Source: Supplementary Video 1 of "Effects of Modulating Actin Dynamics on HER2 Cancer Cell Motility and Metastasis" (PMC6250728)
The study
The authors treat HER2-positive human cancer cell lines with mycalolide B (Myc B), a marine macrolide toxin known to sever and cap actin filaments, and test what it does to the cells' actin, growth, movement and spread.

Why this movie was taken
It is the high-resolution live view of filamentous actin in cells given a low, sublethal dose of the toxin (25 nM). The cells are SKOV3 (human ovarian cancer, HER2-positive) stably expressing LifeAct-GFP (green), a reporter that labels F-actin. It is a single green-channel view, with one main cell and part of another at the lower right edge. Imaging was on a Zeiss laser scanning confocal with an Airyscan super-resolution detector; the methods describe cells on fibronectin-coated glass. The supplement gives up to 6 hours (60X objective), the methods a baseline image plus 4 hours (100X). No clock or scale bar is visible in the frames supplied, so the frame interval, the scale and the moment of toxin addition are not known.

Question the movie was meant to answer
Does F-actin in these cells change during exposure to 25 nM Myc B, and if so, where in the cell and over what time?

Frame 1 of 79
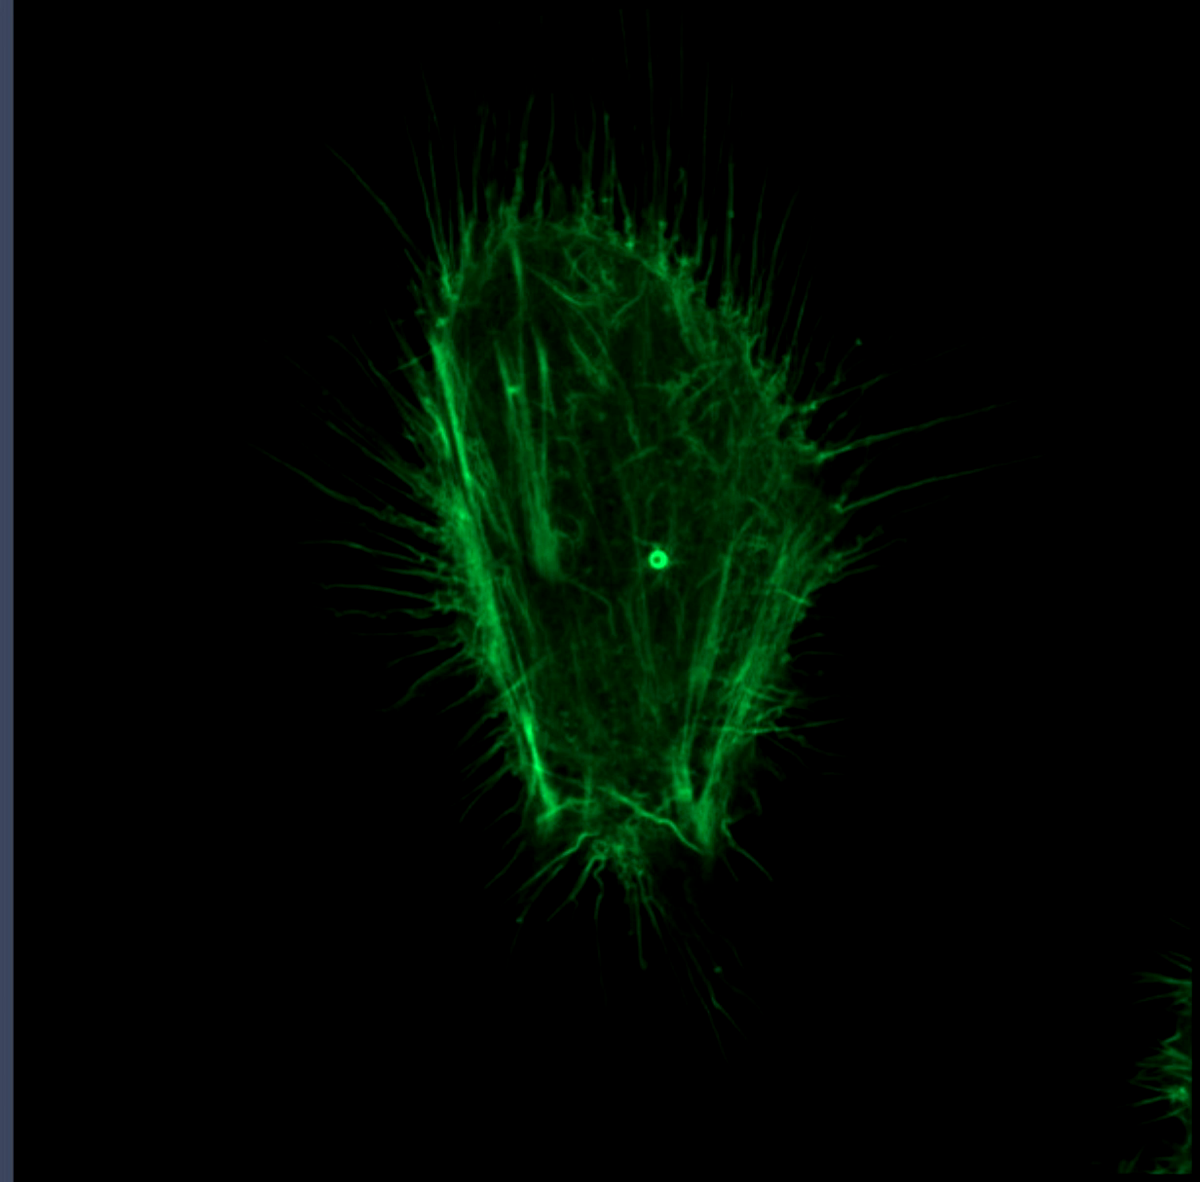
This SKOV3 ovarian cancer cell is well spread, with its F-actin sorted into several distinct networks that LifeAct-GFP reports together. Thick, straight bundles run along both flanks and converge on two bright ends at the narrow pole. They are most likely contractile stress fibres, which in other adherent cells contain myosin II and pull on integrin adhesions, here probably to fibronectin. Between them lies a finer, dimmer meshwork, with curved bundles near the broad pole. Dozens of thin actin-filled processes radiate from nearly the whole margin; one frame cannot separate growing filopodia from retraction fibres left by a withdrawing edge. No broad lamellipodium is evident, so the direction of travel, if any, is unclear. A small bright ring near the cell's middle may be actin around a vesicle or a podosome-like structure.

These networks normally persist through turnover: filaments grow mainly at their barbed ends while older ones are disassembled and their subunits recycled. Mycalolide B severs filaments and caps barbed ends, so the experiment asks which networks a sublethal dose weakens first. For now bundles and protrusions look continuous, with no obvious collapse, but since the time of toxin addition is unknown, this is a starting reference rather than a proven untreated state.

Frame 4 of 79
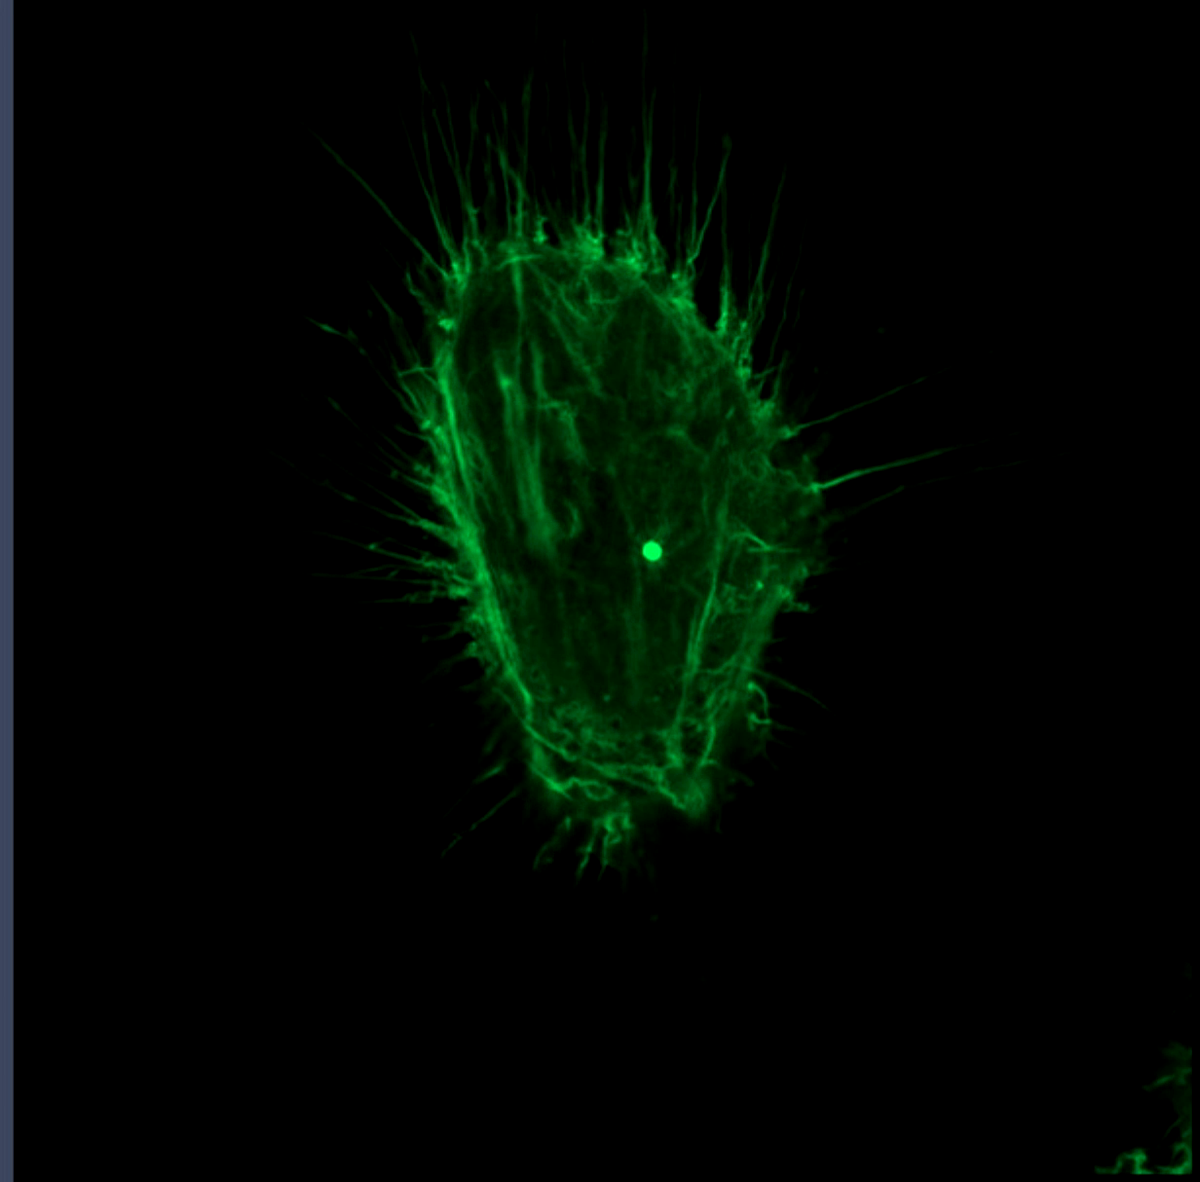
The cell is starting to draw in its margin while most of its load-bearing actin stays in place. By frame 3 its spread area has fallen by roughly 6%. The flank facing the neighbour, where two long side protrusions attach, has moved inward; its thick outer bundle of stress fibres looks slimmer, so I will call it the weakened flank, and a separate straight inner bundle stands out beside it. The opposite flank's bundles stay continuous. The broad pole also pulls inward while its long straight threads remain outside, so many are probably retraction fibres. Myosin pulling on adhesions that are beginning to yield would explain this, with or without severing by the toxin.

In frame 4 almost every fine structure changes at once: the central ring looks filled, the meshwork dims, the narrow pole's long threads vanish, the bundles there look wavy and curled, and the neighbour's spikes disappear too. A focal plane farther from the glass explains all of this most simply, so these kinked strands are not good evidence that stress fibres have slackened or been severed.

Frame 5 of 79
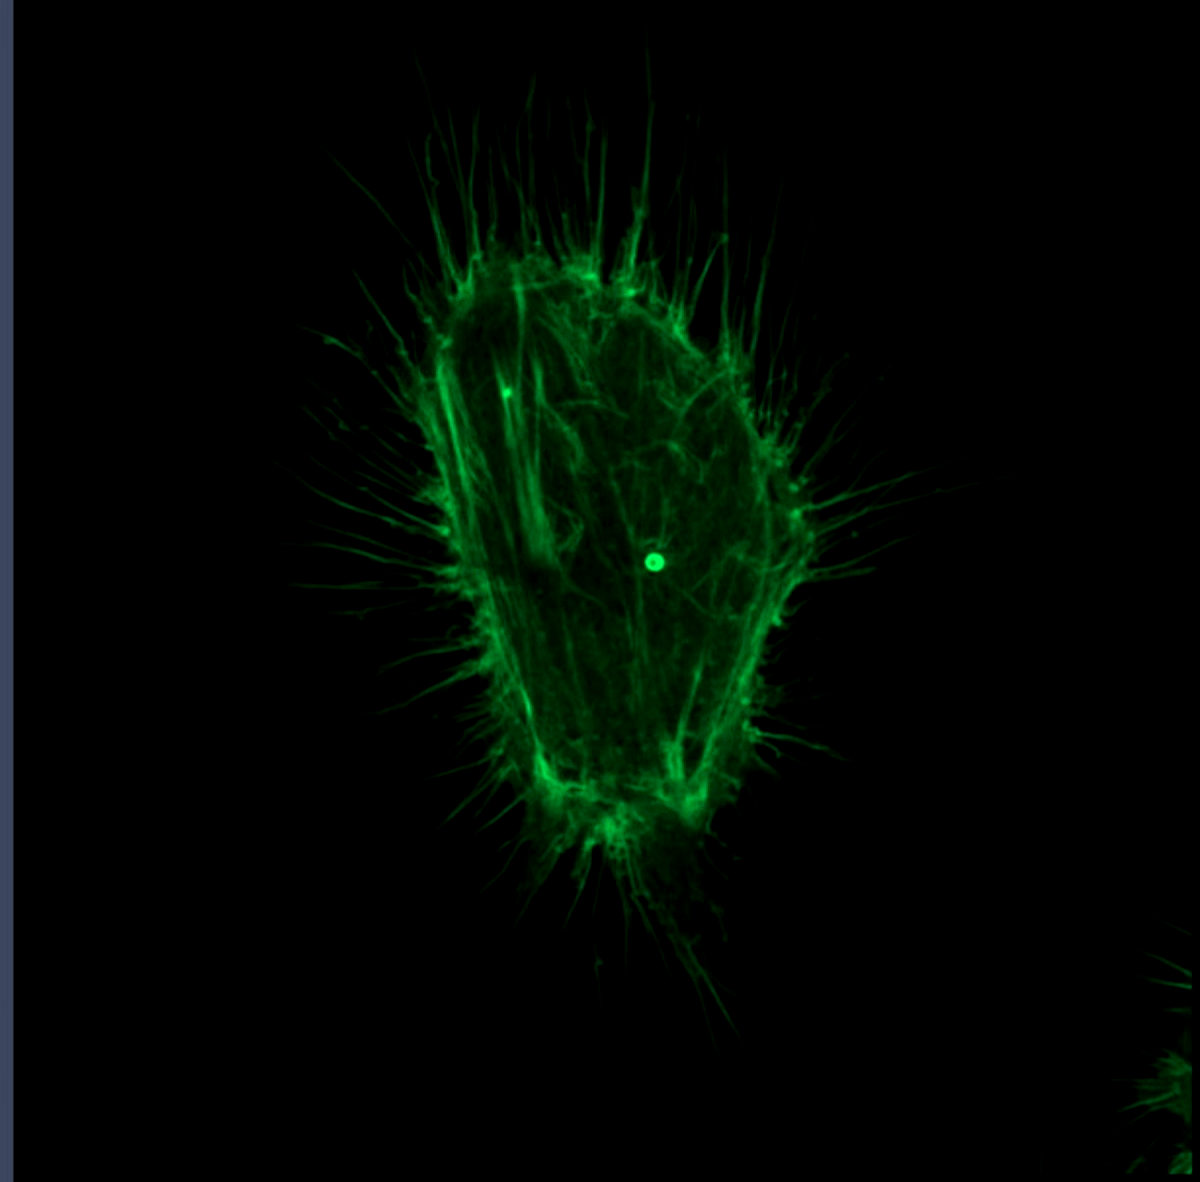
The cell still carries a continuous stress fibre frame, and the one clear loss is on the weakened flank. Its outer bundle is thick and unbroken, but the long straight inner bundle seen at frame 3 is now only a short stub near the narrow pole. Loss of an anchor at its far end, followed by shortening under myosin tension, could do this, and so could severing with poor regrowth from capped barbed ends.

At the narrow pole, straight bundles end in two bright foci, the wavy arcs are gone, and straight processes, including a long thin pair, are visible again. The central ring is hollow once more, the fine meshwork is sharp, and the neighbour regains straight spikes, all in one step. Such a simultaneous change is better explained by focus returning to the plane near the glass than by rapid reassembly of actin, so it says little about how well the cell can rebuild filaments at this dose.

The broad pole stays drawn in, with its long threads still outside. The opposite flank keeps its bundles and shows more long processes, so no lasting toxin effect on F-actin is established yet.

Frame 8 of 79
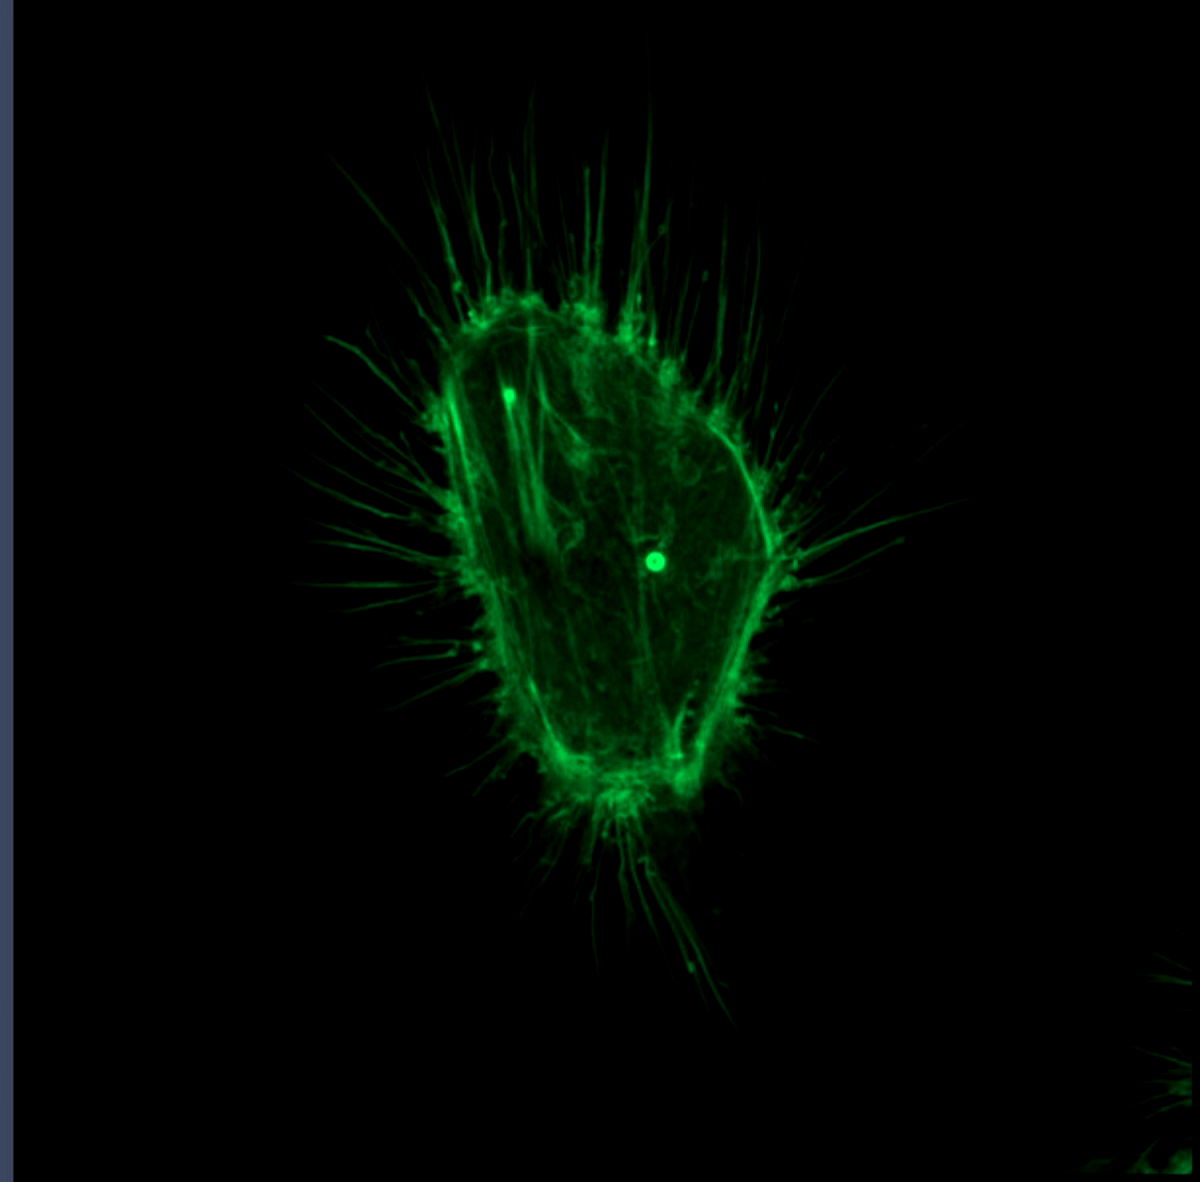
The cell keeps contracting, and its edge retreats without its stress fibre frame collapsing. From frame 7 the broad pole, the weakened flank and the narrow pole all draw inward, and the spread area has fallen by about an eighth by frame 8. The long threads keep their outer tips almost in place as the margin withdraws, which strengthens the case that many are retraction fibres still attached to the glass. The central ring and the inner bundles beside it barely move, so this is retreat of the edge rather than drift of the whole cell.

Along the weakened flank, F-actin gathers into a smooth arc near the broad pole, most likely a bundle under myosin tension between remaining adhesions. Curved bundles in the interior fade or fragment, and the stub near the narrow pole shortens and bends, while the opposite flank stays continuous. Barbed-end capping could limit regrowth of finer networks and edge protrusion while contraction continues. Ordinary retraction remains possible, though the neighbour's visible edge also recedes.

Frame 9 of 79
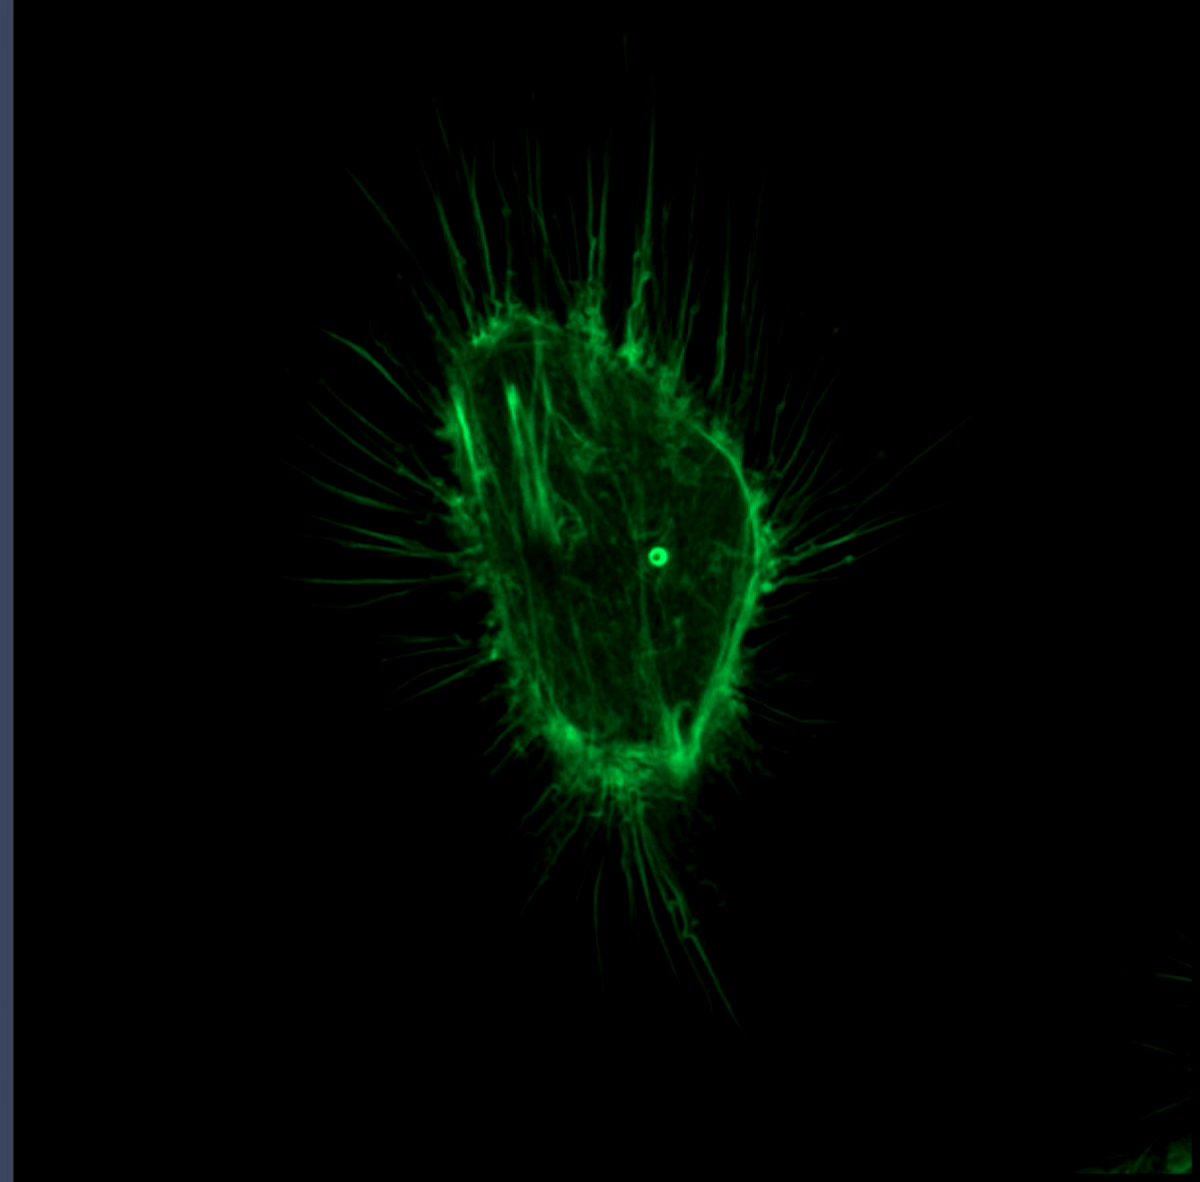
The cell continues to shrink from its whole margin, and its flank bundles are losing straight, anchored ends. On the weakened flank, the corner where the two long side protrusions attach has moved inward and rounded, leaving one smooth, continuous arc of F-actin. An adhesion there has probably slipped or weakened, so myosin tension now spreads along the curve. Those protrusions also shorten, one ending in a bright bead, so they are withdrawing rather than staying fixed like the broad-pole threads.

At the narrow pole, the opposite flank's sharp bundle end becomes a diffuse F-actin patch, while the bent stub curls into a hook. The long threads below keep their far tips but become kinked, as slackening fibres would. The opposite flank's bundle stays bright near the broad pole but is fainter beyond its upper stretch.

This fits severing and capping that hinder repair under tension, but normal retraction is still possible. The reopened ring may only reflect focus.

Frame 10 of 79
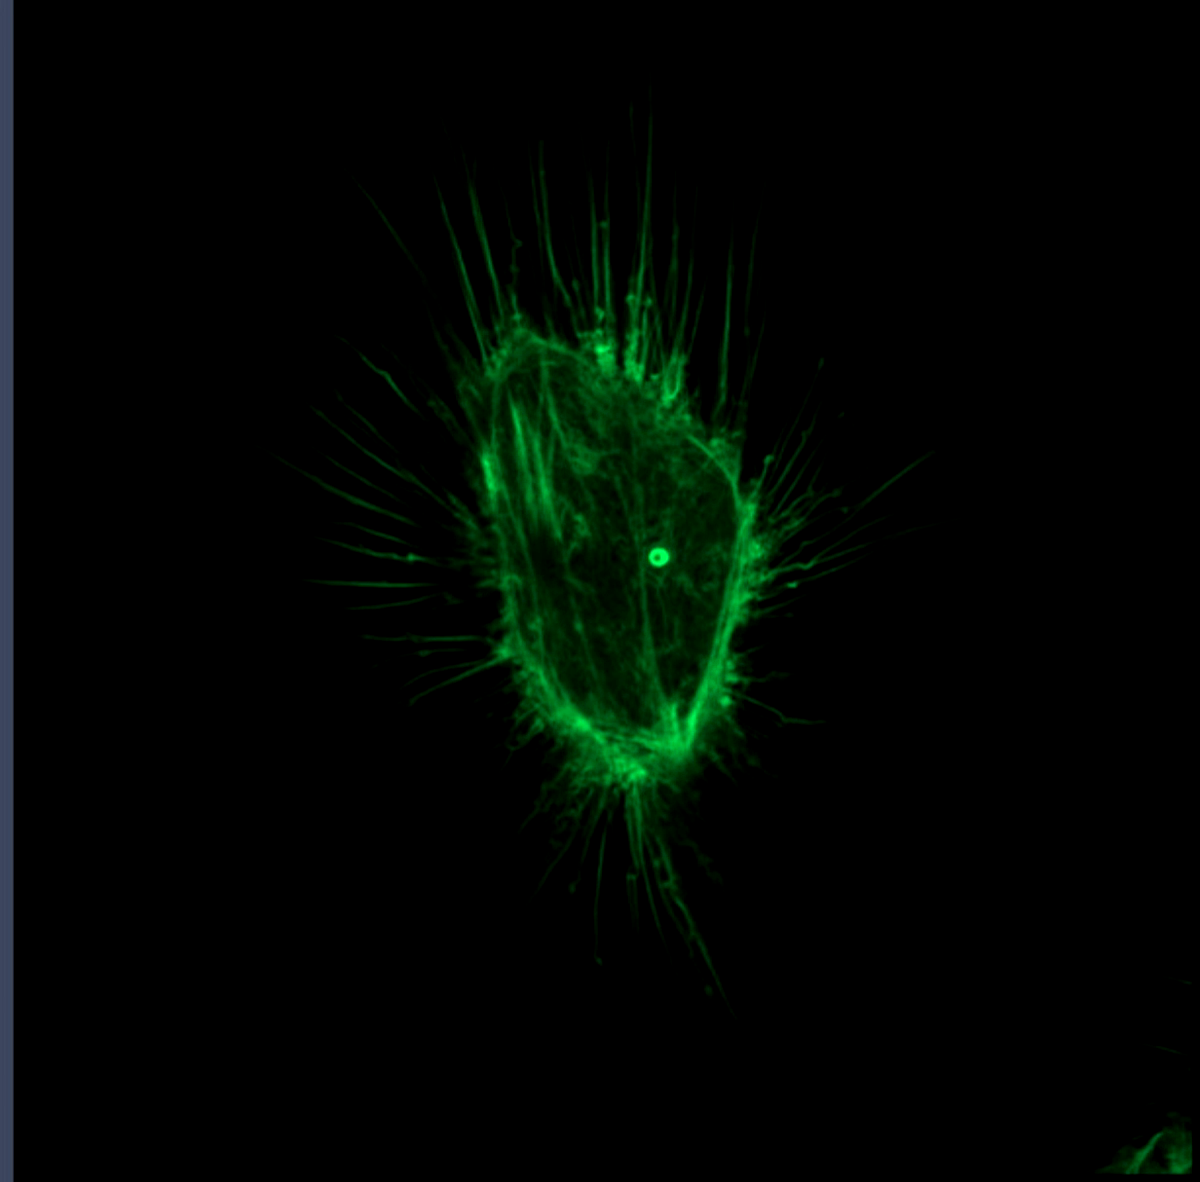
The cell keeps contracting, and the flank that had held best, opposite the weakened one, now draws in near the broad pole. Its straight edge bundle there shortens to an F-actin patch as the margin moves inward, and the neighbouring inner bundles lose their bright upper ends. Those ends probably sat at adhesions, so a lost anchor or filament loss could explain this, and a small focus change could contribute.

F-actin is being rearranged rather than simply lost. At the narrow pole, strands align into a crosswise bundle joining the two bright foci, the hook disappears, and a thin bundle past the ring becomes more distinct. Myosin could gather existing filaments this way even with barbed-end growth limited by capping.

Most broad-pole threads stay extended, but beads cluster at their bases, perhaps excess membrane and actin left by the retreating edge. Several side threads shorten. The neighbour does not simply withdraw in step: its last outer spikes fade, but more of its body, with a curved bundle, now shows at the edge of the view. Its changes are therefore only weak support for a shared cause.

